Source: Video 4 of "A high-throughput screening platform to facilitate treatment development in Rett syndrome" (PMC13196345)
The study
The authors grow astrocytes from human stem cell lines with MECP2 mutations (Rett syndrome) and matched controls, screen drugs and siRNAs using mitochondrial membrane potential as the readout, and examine selected candidates with further assays, including live calcium imaging.

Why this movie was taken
It belongs to a set of calcium recordings of control astrocytes, mutant astrocytes, and mutant astrocytes given siRNA against LRRC17 (a pool or one of four single siRNAs), imaged three days after transfection. There is no caption; from the numbering this is probably mutant astrocytes with single siRNA #1, but that is not certain. The mutation is given as R294X in the figure legend and T158M in the text. Cells are loaded with the calcium dye Fluo-4 (brighter when calcium rises), shown in false colour, apparently blue for low and red for high signal. Single panel, no stimulus described. The printed clock runs 00:00 to 04:25, apparently min:s, about 1 s per frame; the methods state one frame every 2 s. Scale bar 100 µm.

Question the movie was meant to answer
Do these astrocytes show spontaneous calcium changes, and if so in which cells, how often and how strongly?

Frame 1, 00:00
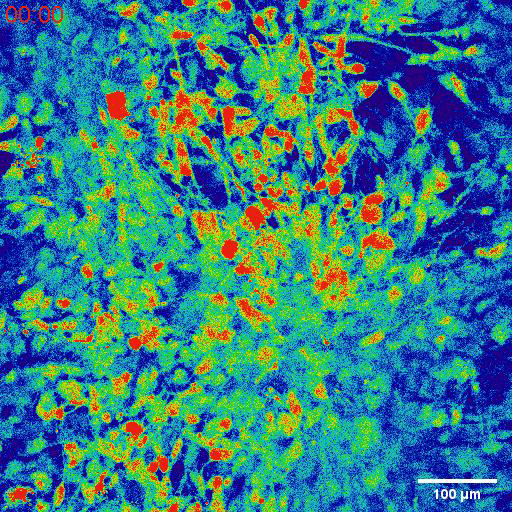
This is a dense culture of human stem cell-derived astrocytes, probably MECP2-mutant cells three days after transfection with a single siRNA against LRRC17. The condition stays uncertain, because the same recording is supplied under two video numbers (4 and 5). Astrocytes do not fire action potentials like neurons; they signal largely through cytosolic calcium. In astrocytes generally, IP3 receptors release calcium from the endoplasmic reticulum, entry through the plasma membrane adds to it, and SERCA pumps, membrane extrusion and mitochondria clear it over seconds to tens of seconds. Gap junctions and released ATP can carry the signal to neighbours. In human R294X astrocytes, about 30% of cells oscillated spontaneously against 18% of controls (PMC5902163). With no stimulus described, the recording tests whether these cells do the same, singly or together.

At the start, Fluo-4 signal differs widely between cells. Broad, overlapping cells form a sheet of low to moderate signal, while scattered compact or rounded somata are near the top of the scale. Around cell-free gaps, elongated cells extend thin processes. The strongest cells may be caught mid-transient, but they may equally be thicker, carry more dye, or be stressed cells with sustained high calcium. Fluo-4 is not ratiometric, so one frame cannot separate these; only cells whose signal rises and falls will count as active.

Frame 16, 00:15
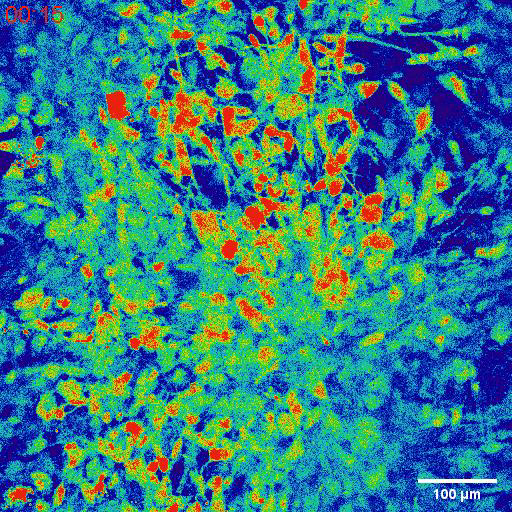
Over these 15 s most astrocytes hold their calcium steady, and the few that change do so separately, with no wave crossing the sheet. A small flattened soma left of centre, beside a dark gap, goes from low to moderate Fluo-4 signal within about 4 s, by 00:08, and is still raised at the end. An elongated soma farther left starts partly raised and sinks to the level of the sheet, the tail of a transient that began before the recording. A cell cut by the upper edge, beside the upper gap, rises and falls once, peaking near 00:08. A thin process from the compact cell cluster beside the upper gap lights up along its length at about 00:14. The cell-confined rises would suit IP3-driven release from the endoplasmic reticulum, with gap-junction spread too weak to recruit neighbours, but the recording does not test the source. The process could be a local calcium rise or a slight focus shift.

Most of the strongest somata stay near the top of the scale throughout, which makes a brief transient less likely for them. Sustained calcium, heavy dye loading or thickness remain possible, and saturation could hide further change.

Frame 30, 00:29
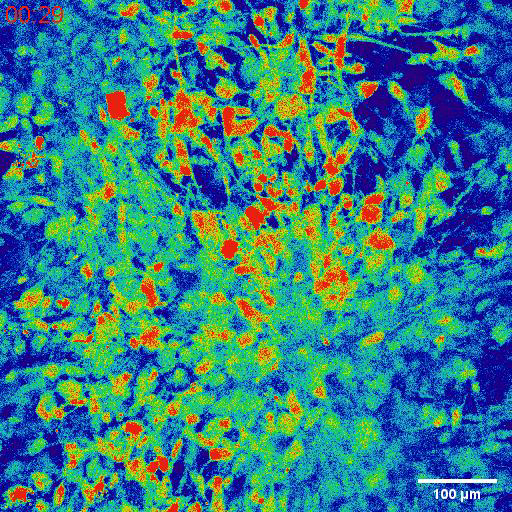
The clearest spontaneous calcium transient so far begins here: an elongated soma left of centre, at the level of the sheet until about 00:26, jumps to near the top of the Fluo-4 scale within a second or so at 00:27 and is still high at 00:29. So abrupt a rise suggests regenerative release, probably IP3 receptors amplified by calcium itself, though entry through the plasma membrane could contribute. Its neighbours do not follow, so the signal remains in one cell for now.

It is not the only active cell. An elongated cell bordering the upper right gap rises sharply between about 00:21 and 00:25 and then eases, and a soma below the centre starts to brighten as the interval ends. The cell at the upper edge peaks again near 00:19, about 11 s after its first rise. Elsewhere a bright soma below the centre fades gradually, consistent with pumps and exchangers clearing calcium. The thin process noted earlier fades within several seconds while adjacent somata hold steady, which favours a brief local calcium rise over a focus shift without proving it. Most cells, including the brightest somata, remain unchanged, so activity is sparse and asynchronous.

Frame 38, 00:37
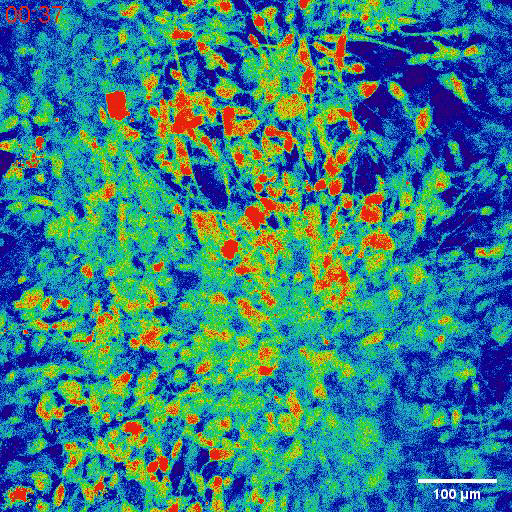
The transient left of centre now runs down: the elongated soma loses Fluo-4 signal steadily from 00:28, is roughly half recovered by about 00:36 and still slightly raised at 00:37. A rise within a second and a decline over about 10 s mark a real calcium event rather than heavy dye loading; clearance probably combines SERCA reuptake with extrusion once release stops.

Several other astrocytes fire meanwhile. A soma below the centre peaks at about 00:31 and a small soma low on the left at about 00:33. Below and right of centre, a branched cell jumps out of the sheet between 00:31 and 00:33 along its body and arms and is already declining by 00:37. A compact soma just below the centre, about 85 µm from it, climbs from about 00:32 to near the top of the scale by 00:37. In the upper cluster, a star-shaped soma fills towards the top of the scale. The order could suggest ATP or gap-junction signalling, but the cells between show no clear travelling rise, and a soma beside the branched cell had been rising slowly before it fired. Independent firing is at least as likely. Most other cells hold steady.

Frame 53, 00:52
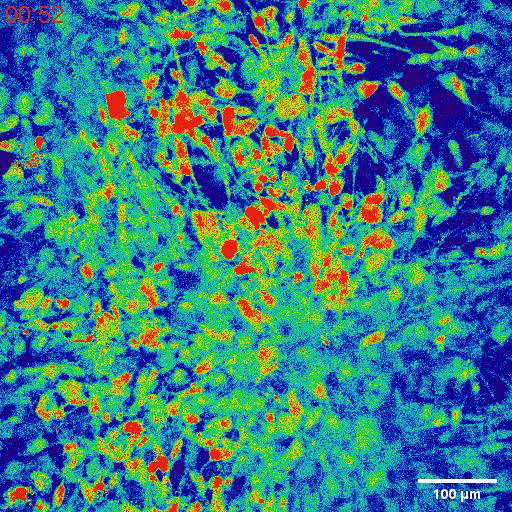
The transients under way at 00:37 run down at different rates. The branched astrocyte below and right of centre sinks back towards the level of the sheet by about 00:46. The compact soma nearby holds high Fluo-4 signal to about 00:42, then fades to moderate by 00:47 to 00:52. The longer plateau probably reflects release or entry lasting longer, or slower clearance by SERCA and plasma-membrane extrusion; the recording cannot separate these. No cell between or around them follows, which weakens the case for transmission through gap junctions or ATP.

The elongated soma left of centre fires again, in the same place and shape as before: a partial rise peaks near 00:41, only about 14 s after the first, and a stronger one near 00:49 is still high at the end. It is therefore a repetitively active cell, probably releasing calcium again before stores or IP3 receptors have fully recovered, which could explain the weaker middle event. A small soma right of centre brightens by about 00:45 and stays raised, and an elongated soma at the far left rises near 00:50. The star-shaped soma in the upper cluster reaches the top of the scale and stays there. The brightest somata and most of the sheet remain steady.

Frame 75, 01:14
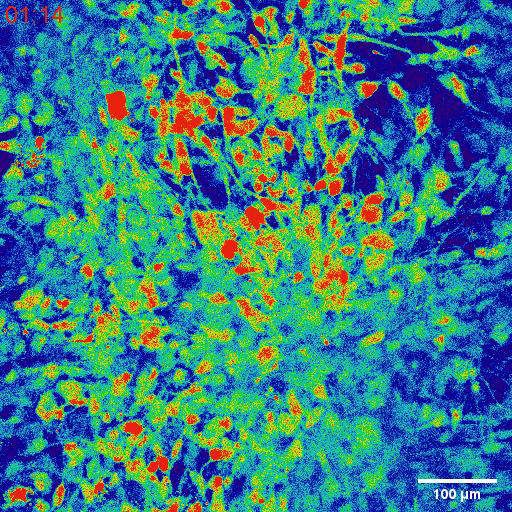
The elongated soma left of centre continues to fire: its Fluo-4 signal, high at 00:52, falls most of the way by about 01:07, then jumps again between 01:09 and 01:11 and is only beginning to decline at 01:14. Following the peak near 00:49 by about 22 s, this fits repeated IP3-driven release with pumps clearing calcium in between, though the source is not tested. Its neighbours stay level. The branched astrocyte below and right of centre and the cells around it do not fire.

Rhythmic activity also shows in parts of other cells. One limb of the arched cell by the upper gap dims, brightens abruptly between about 00:54 and 00:57, and dims again within several seconds, while the rest of that cell barely changes. A lobe of a bright soma right of centre behaves similarly, rising by about 01:10. The cell at the upper edge keeps peaking about every 12 s. Such local, repeated rises point to release sites cycling within single cells rather than a network signal, and no wave crosses the sheet.

Most of the brightest somata stay near the top of the scale for over a minute, so sustained calcium, heavy dye loading or thickness explains them better than brief transients.

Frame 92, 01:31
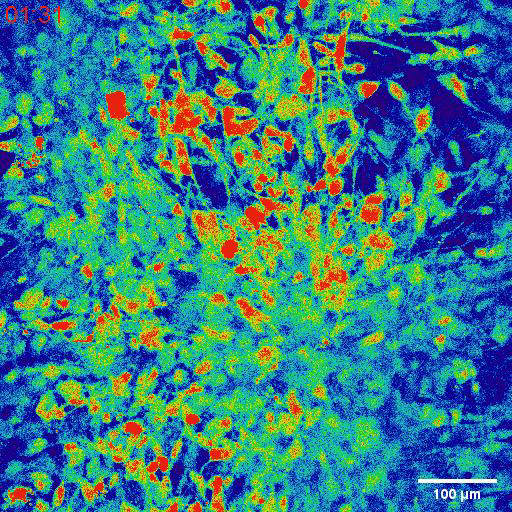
The elongated soma left of centre fires once more in a cell-confined transient: after a small bump near 01:18 its Fluo-4 signal jumps to near the top of the scale between 01:23 and 01:24, then falls about halfway by 01:31. Its main rises now fall near 00:27, 00:49, 01:11 and 01:24, so it repeats irregularly at gaps of about 13 to 22 s, probably IP3-driven release with store refilling and receptor recovery helping set the pace. Its neighbours again do not follow.

Other cells keep their own time. The far-left elongated soma fires near 01:24, about 34 s after its last rise. The limb of the arched cell by the upper gap brightens by about 01:19 and dims by 01:30, some 22 s after its previous peak. One arm of the angular soma in the upper cluster rises slowly and stays high. A thin process in the gap beside the compact cluster gains signal at about 01:18 and keeps it; calcium could be rising locally, but movement or a slight focus shift fits too. The small flattened soma beside the gap left of centre, raised since 00:08, sinks back towards baseline, so that long elevation also ends in clearance. Most of the sheet stays steady.

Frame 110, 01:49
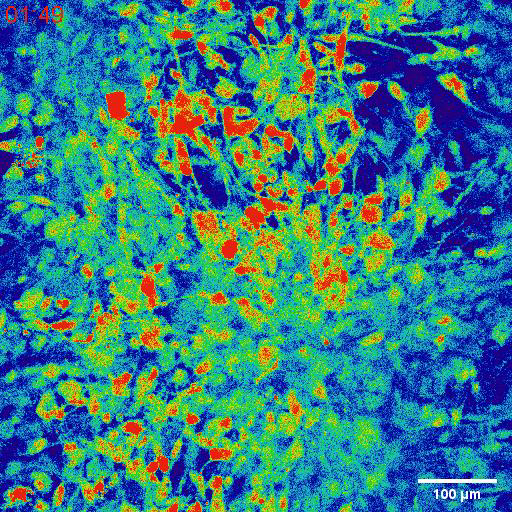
Two astrocytes that fired before fire again, so spontaneous activity recurs in particular cells rather than spreading through the sheet. The branched astrocyte below and right of centre lights up along its body and arms at 01:32 to 01:33, a minute after its first event. It is half recovered by about 01:42 and near the level of the sheet by 01:49, the same strength and time course as before, as if each cycle releases a similar amount of calcium and clears it at a similar rate.

The elongated soma left of centre recovers fully, then jumps to near the top of the Fluo-4 scale between 01:48 and 01:49. That gap of about 25 s follows gaps of roughly 22, 22 and 13 s, which fits irregular IP3-driven cycles of release and store refilling. Its neighbours stay steady.

Slower events occur elsewhere. An elongated cell in the upper right gap rises from about 01:32 to a peak near 01:46, and an elongated soma just below the centre starts a gradual fall. The limb of the arched cell by the upper gap peaks near 01:38 and is bright again by 01:49, continuing its roughly 20 s rhythm at a fixed place in the cell, which favours local calcium cycling over movement.

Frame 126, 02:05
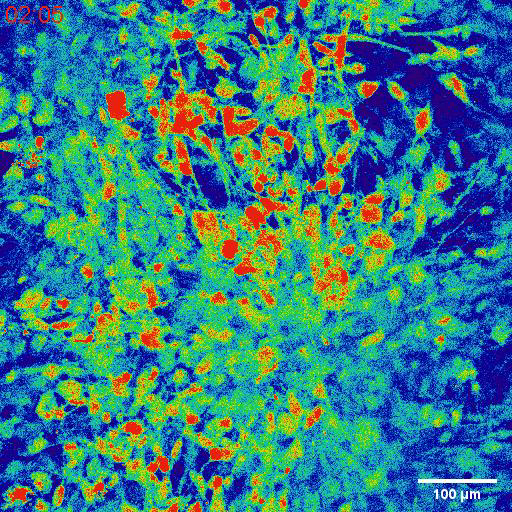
The repeatedly active soma left of centre clears much of its latest calcium rise, losing Fluo-4 signal between 01:49 and about 01:57. It then shows a smaller rebound peaking near 02:01 that is fading at 02:05. An event only about 12 s after the last peak, from an incompletely recovered level, would fit partly refilled stores or IP3 receptors still recovering, though the recording tests neither. The soma just below it is only slightly higher and does not match that rebound.

A compact soma well below and right of centre makes a clearer new event: it climbs from about 02:01 to near the top of the scale by 02:05. It is a different cell from the compact one that fired at 00:36, which lies nearer the centre and is itself starting a slower rise now. The two are about 90 µm apart and rise at about the same time, but nothing visible travels between them.

Near the centre, a patch of cells brightens modestly from about 01:57. Local gap-junction or ATP coupling is possible, but so is coincidence; no wave spreads beyond it, and most cells stay steady.

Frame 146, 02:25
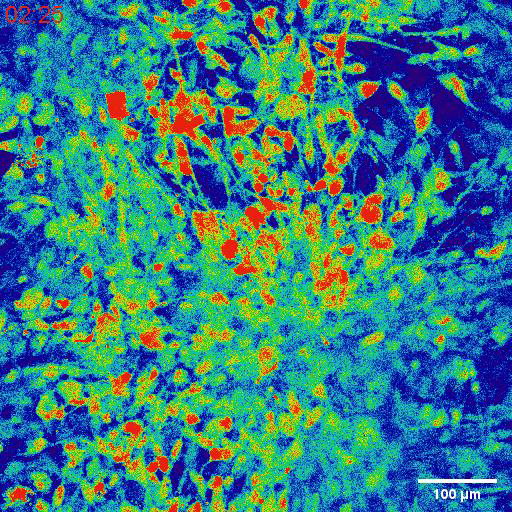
The most active astrocytes now clear calcium, while several others begin slow rises of their own. The compact soma below and right of centre stays high to about 02:12 and is moderate by 02:25, so its abrupt rise was a true transient. The repeatedly active soma left of centre completes its decline by about 02:15 and does not fire again here. This silence, longer than the gap before its last rebound, would fit store refilling or IP3 receptor recovery, but irregular triggering is equally possible.

The small flattened soma beside the gap left of centre rises again by about 02:10, its second elevation. An elongated cell near the right edge, beside the gap there, climbs from about 02:08 and is clearly higher by 02:25, and a soma at the upper left brightens from about 02:10. The compact cell just below the centre peaks near 02:13 and eases. The limb of the arched cell by the upper gap peaks near 02:17. These cells lie far apart and keep different time courses, which favours independent, cell-intrinsic release over transmission. The patch near the centre stays modestly raised with no wave leaving it. Most of the sheet and the brightest somata stay steady.

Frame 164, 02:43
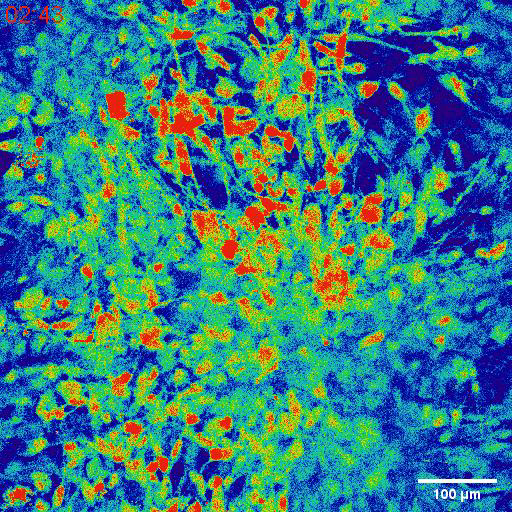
Two astrocytes that fired before fire again, each alone, which strengthens the view that particular cells repeatedly generate their own calcium transients. The branched astrocyte below and right of centre lights up along its body and arms at 02:26 to 02:27, is half recovered by about 02:34 and rejoins the sheet by about 02:40. Its events near 00:33, 01:33 and now 02:27 are roughly a minute apart and nearly equal in strength, and such spacing suggests a slow intrinsic cycle, probably IP3-driven release followed by store refilling and receptor recovery.

The elongated soma left of centre jumps to near the top of the Fluo-4 scale at 02:29, then falls over about 10 s to a moderate level that it keeps to the end of the interval, so entry or weak release may outlast the spike. It lies about 240 µm from the branched cell and follows within about 3 s, far faster than triggered waves of about 9–23 µm/s in cultured astrocytes (PMC5640625), and cells between them stay quiet, so coincidence is likelier than transmission.

The ring-shaped patch right of the centre is modestly higher by 02:43, while most other cells hold steady.

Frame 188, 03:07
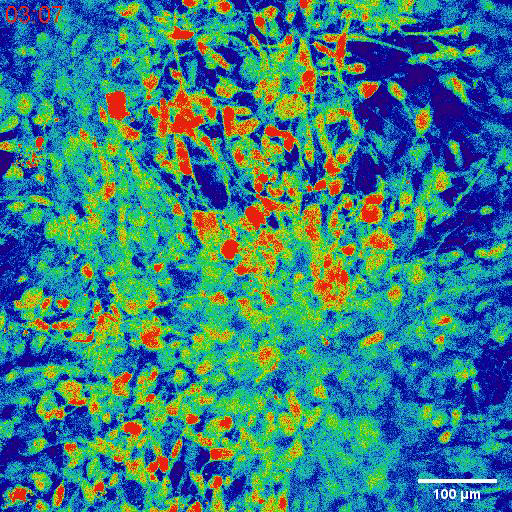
The culture shows no wave, and much of the change is clearance. The elongated cell beside the right-hand gap, raised since about 02:10, falls through the interval, and the arm of the angular soma in the upper cluster, high since about 01:31, loses some Fluo-4 signal from around 02:51. Their slow course differs from the seconds-long spikes elsewhere and would suit sustained calcium entry that tapers off, or prolonged IP3-driven release, with pumps gradually gaining ground. The fall also shows that a lasting bright signal is not always just heavy dye loading. The repeatedly active soma left of centre holds its moderate tail to about 03:00 and then loses it. The branched cell stays quiet, as its roughly one-minute spacing would predict.

One cell moves the other way: a compact soma low on the right side, dim until now, climbs steadily from about 02:53 to moderate signal by 03:07, a slow rise more like sustained entry than a burst of release. Smaller oscillators continue: the limb of the arched cell peaks near 02:47, the far-left elongated soma fires near 02:52, and the cell at the upper edge peaks near 02:48 and 03:05. None recruits its neighbours.

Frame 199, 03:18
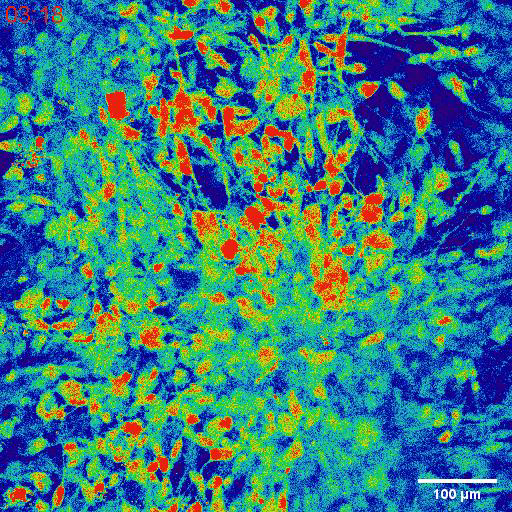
The branched astrocyte below and right of centre fires a fourth time, supporting the idea of a slow, cell-intrinsic oscillator. Its Fluo-4 signal stays level with the sheet through about 03:13, jumps along its body and arms by 03:15 to 03:16 and is still up at 03:18. With earlier events near 00:33, 01:33 and 02:27, its gaps are about 60, 54 and 49 s. Each cycle probably ends when store refilling and IP3-receptor recovery permit another release; the shortening is slight and too few cycles exist to call it a trend. Its neighbours again do not follow.

Elsewhere calcium is being cleared in one large cell: the star-shaped soma in the upper cluster, near the top of the scale at 03:07, dims along its lower right arm by 03:18, as pumps would achieve if release or entry wanes. The compact soma low on the right keeps gaining, more slowly than before. The limb of the arched cell by the upper gap peaks once more, near 03:11. The small flattened soma beside the gap left of centre and the ring-shaped patch remain raised, and most cells hold steady.

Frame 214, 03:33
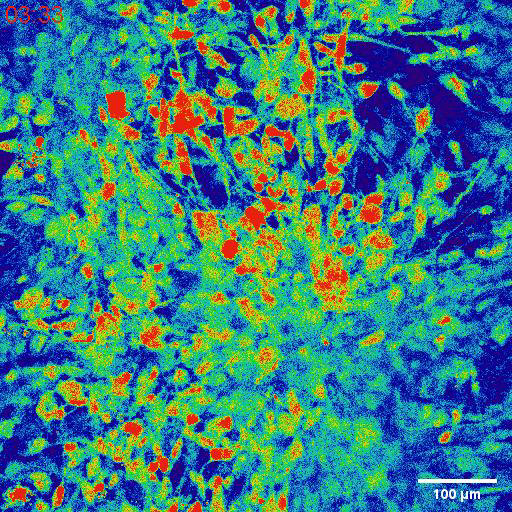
The branched astrocyte below and right of centre finishes its fourth transient: its Fluo-4 signal falls from 03:18, is about half recovered at 03:23 to 03:24 and is level with the sheet by about 03:31. The whole event lasts roughly 15 s, with a half-width near 9 s, and stays confined to that cell, as expected if a short burst of release is cleared by SERCA and membrane extrusion.

The large star-shaped soma in the upper cluster reverses its decline. Its dimmed arm stays low to about 03:22 and refills by 03:28, and the body and arms are near the top of the scale again, so the earlier fall was a dip within a long elevation rather than lasting clearance. Renewed entry or release could explain this, and regional changes within the cell are possible; adjacent somata do not clearly follow.

The ring-shaped patch eases slightly. At 03:33 the repeatedly active elongated soma left of centre, level with the sheet since about 03:08, steps up abruptly within a second, which looks like the start of another transient after a rest of about a minute. Most cells stay steady.

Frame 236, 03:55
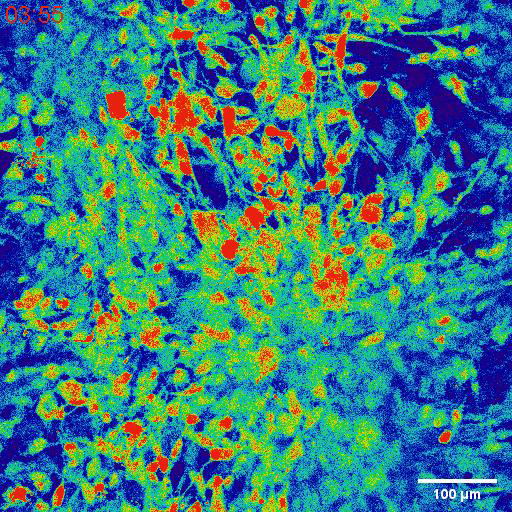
The repeatedly active astrocyte left of centre completes the transient that began at 03:33: its elongated soma reaches the top of the Fluo-4 scale at 03:34, falls through 03:40, and shows a weaker second rise near 03:48 before sinking again. The main event comes about 64 s after the one at 02:30, far longer than some earlier gaps. IP3-driven release and store refilling could still drive it, but as an irregular oscillator rather than a clock, and the paired weaker event repeats its behaviour at 02:01. Adjacent cells do not follow.

Slower changes occur elsewhere. The compact soma below the centre and the short process beside it gain signal by 03:55, their third elevation, each weaker than the last. The compact soma low on the right side continues the climb it began near 02:53 and approaches the top of the scale; entry or weak, prolonged release could do this. The small flattened soma beside the gap left of centre drops to baseline by about 03:45, ending an elevation of about a minute and a half. The far-left elongated soma and the arched cell's limb each fire once, near 03:39 and 03:37. The branched cell stays quiet, and the ring-shaped patch remains raised with no spread outward.

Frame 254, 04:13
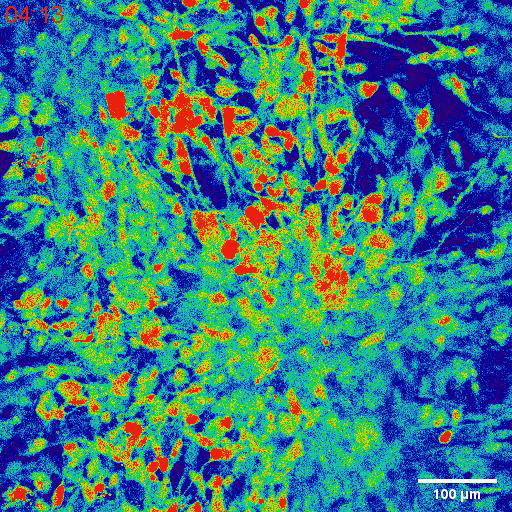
The soma left of centre fires again while most of the culture is quiet: its Fluo-4 signal climbs from the level of the sheet at about 04:02 to a high level by 04:05, then eases by 04:13. This rise takes about 3 s and stays below its strongest peaks, as if release were slower or stores less full, and it comes only about 17 s after the weak event at 03:48. Its neighbours stay level and no wave crosses the sheet. The branched astrocyte below and right of centre stays level with its surroundings through 04:13, about 57 s after its last rise. That already exceeds its previous gap of about 49 s, so the apparent shortening of its cycle does not continue. Its timing still fits a cell-intrinsic oscillator, probably paced by store refilling and IP3-receptor recovery, but a loose one.

The compact soma below the centre loses the modest gain it showed at 03:55, as pumps would achieve once weak release or entry ends. A small rounded soma at the far left rises to near the top of the scale by about 04:08. The star-shaped soma, which had eased, brightens again at about 04:04. The compact soma low on the right remains high, suggesting a sustained elevation rather than a spike, and the ring-shaped patch remains raised without recruiting its surroundings.

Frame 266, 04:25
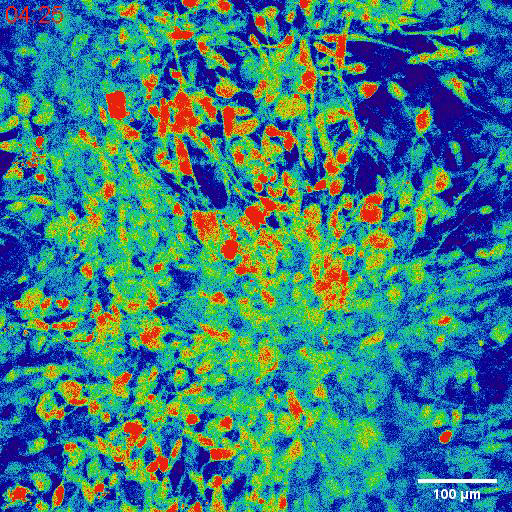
The branched astrocyte below and right of centre fires a fifth time: its body and arms jump out of the sheet between 04:17 and 04:19, and it is still partly raised and falling when the recording ends. This gap is about 63 s after 60, 54 and 49 s, which supports a loose, roughly one-minute cell-intrinsic cycle, probably IP3-driven release followed by store refilling and receptor recovery. The event is close to the earlier ones in strength and rate of decline, and its neighbours again stay level.

Other changes are local. A small soma at the edge of the right-hand gap, and another low on the far left, each flash from baseline within about 2 s near 04:16 and then fade; they lie over 500 µm apart, so the near-coincidence is probably chance. The arched cell's limb peaks near 04:20. The broad, angular soma under the dark central gap gains a little Fluo-4 signal. The compact soma low on the right and the ring-shaped patch stay high, while the star-shaped soma eases slightly.

Over the whole recording, then, these astrocytes do show spontaneous calcium transients, in a minority of cells, asynchronously and without a wave. Some cells fire once, others repeat every 12 s to a minute. Whether LRRC17 knockdown shapes this needs the comparison recordings.

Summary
These human stem cell-derived astrocytes, probably MECP2-mutant and LRRC17 siRNA-treated, produce calcium transients without a described stimulus. In astrocytes generally, IP3 receptors release calcium from the endoplasmic reticulum and membrane entry adds to it; SERCA and membrane extrusion then clear it. Here, a minority of cells rose and fell alone while most of the sheet held steady. An elongated soma left of centre fired near 00:27, 00:49, 01:11, 01:24, 01:49, 02:30, 03:34 and 04:05, with weaker events near 00:41, 02:01 and 03:48. A branched astrocyte below and right of centre fired near 00:33, 01:33, 02:27, 03:16 and 04:19 with almost equal strength, each rising within 1–2 s and taking about 15 s to clear. Faster rhythms ran in a cell at the upper edge (typically about every 12 s) and in one limb of an arched cell by the upper gap (about every 21 s from 00:57). Other cells fired once or a few times, or stayed raised for tens of seconds to minutes. No wave crossed the culture, and no interval was fully silent.

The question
The movie answers much of it. Spontaneous calcium changes clearly occur. Roughly 25 to 50 sites, depending on how large a rise is required, show at least one fast rise, and about 7 to 15 of them three or more. Rates range from a single event to about four or five per minute. Near and distant active sites are equally uncorrelated in time. Strength stays unresolved, because several peaks approach the top of the scale and Fluo-4 is not ratiometric. If frames were really taken every 2 s, intervals may be about twice those stated. In earlier work, human R294X astrocytes oscillated in 30% of cells at 0.74 events per minute, against 18% and 0.41 in controls (PMC5902163). One recording cannot show an effect of mutation or LRRC17 knockdown, and this one is supplied identically as Video 4 and Video 5, so the number does not identify the siRNA.

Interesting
1. Cells keep different clocks: about 12 s, 21 s, 37 s (a far-left soma) and a minute in the branched astrocyte (gaps of 60, 54, 49 and 63 s), while the left-centre soma is irregular. This could mean loose, cell-intrinsic oscillators paced by store refilling and IP3-receptor recovery. I am confident of the recurrence, less of the mechanism; in R294X astrocytes oscillations persisted without external calcium (PMC5902163), which points to stores. Recordings with IP3-receptor block or SERCA inhibition would test it here.

2. Some cells show elevations lasting a minute or more. A small flattened soma left of centre was raised from 00:08 to about 01:20 and again from 02:10 to 03:40. The elongated soma just below the centre was high to about 01:40, low by 02:20 and partly raised again near 03:40. A compact soma low on the right climbed from 02:53 and was still high at 04:25. Sustained entry, mitochondrial weakness or stress could explain this, though shape or focus changes could contribute. Confidence is moderate; ratiometric dye with mitochondrial-potential and viability markers would help.

3. Transients stay confined despite close cell contact, sometimes to one limb of a cell, which could mean weak gap-junction or ATP coupling, or signals below its threshold. Confidence is high for absent waves, low for the cause. Dye transfer and single-cell IP3 uncaging, compared with control astrocytes, would test it.

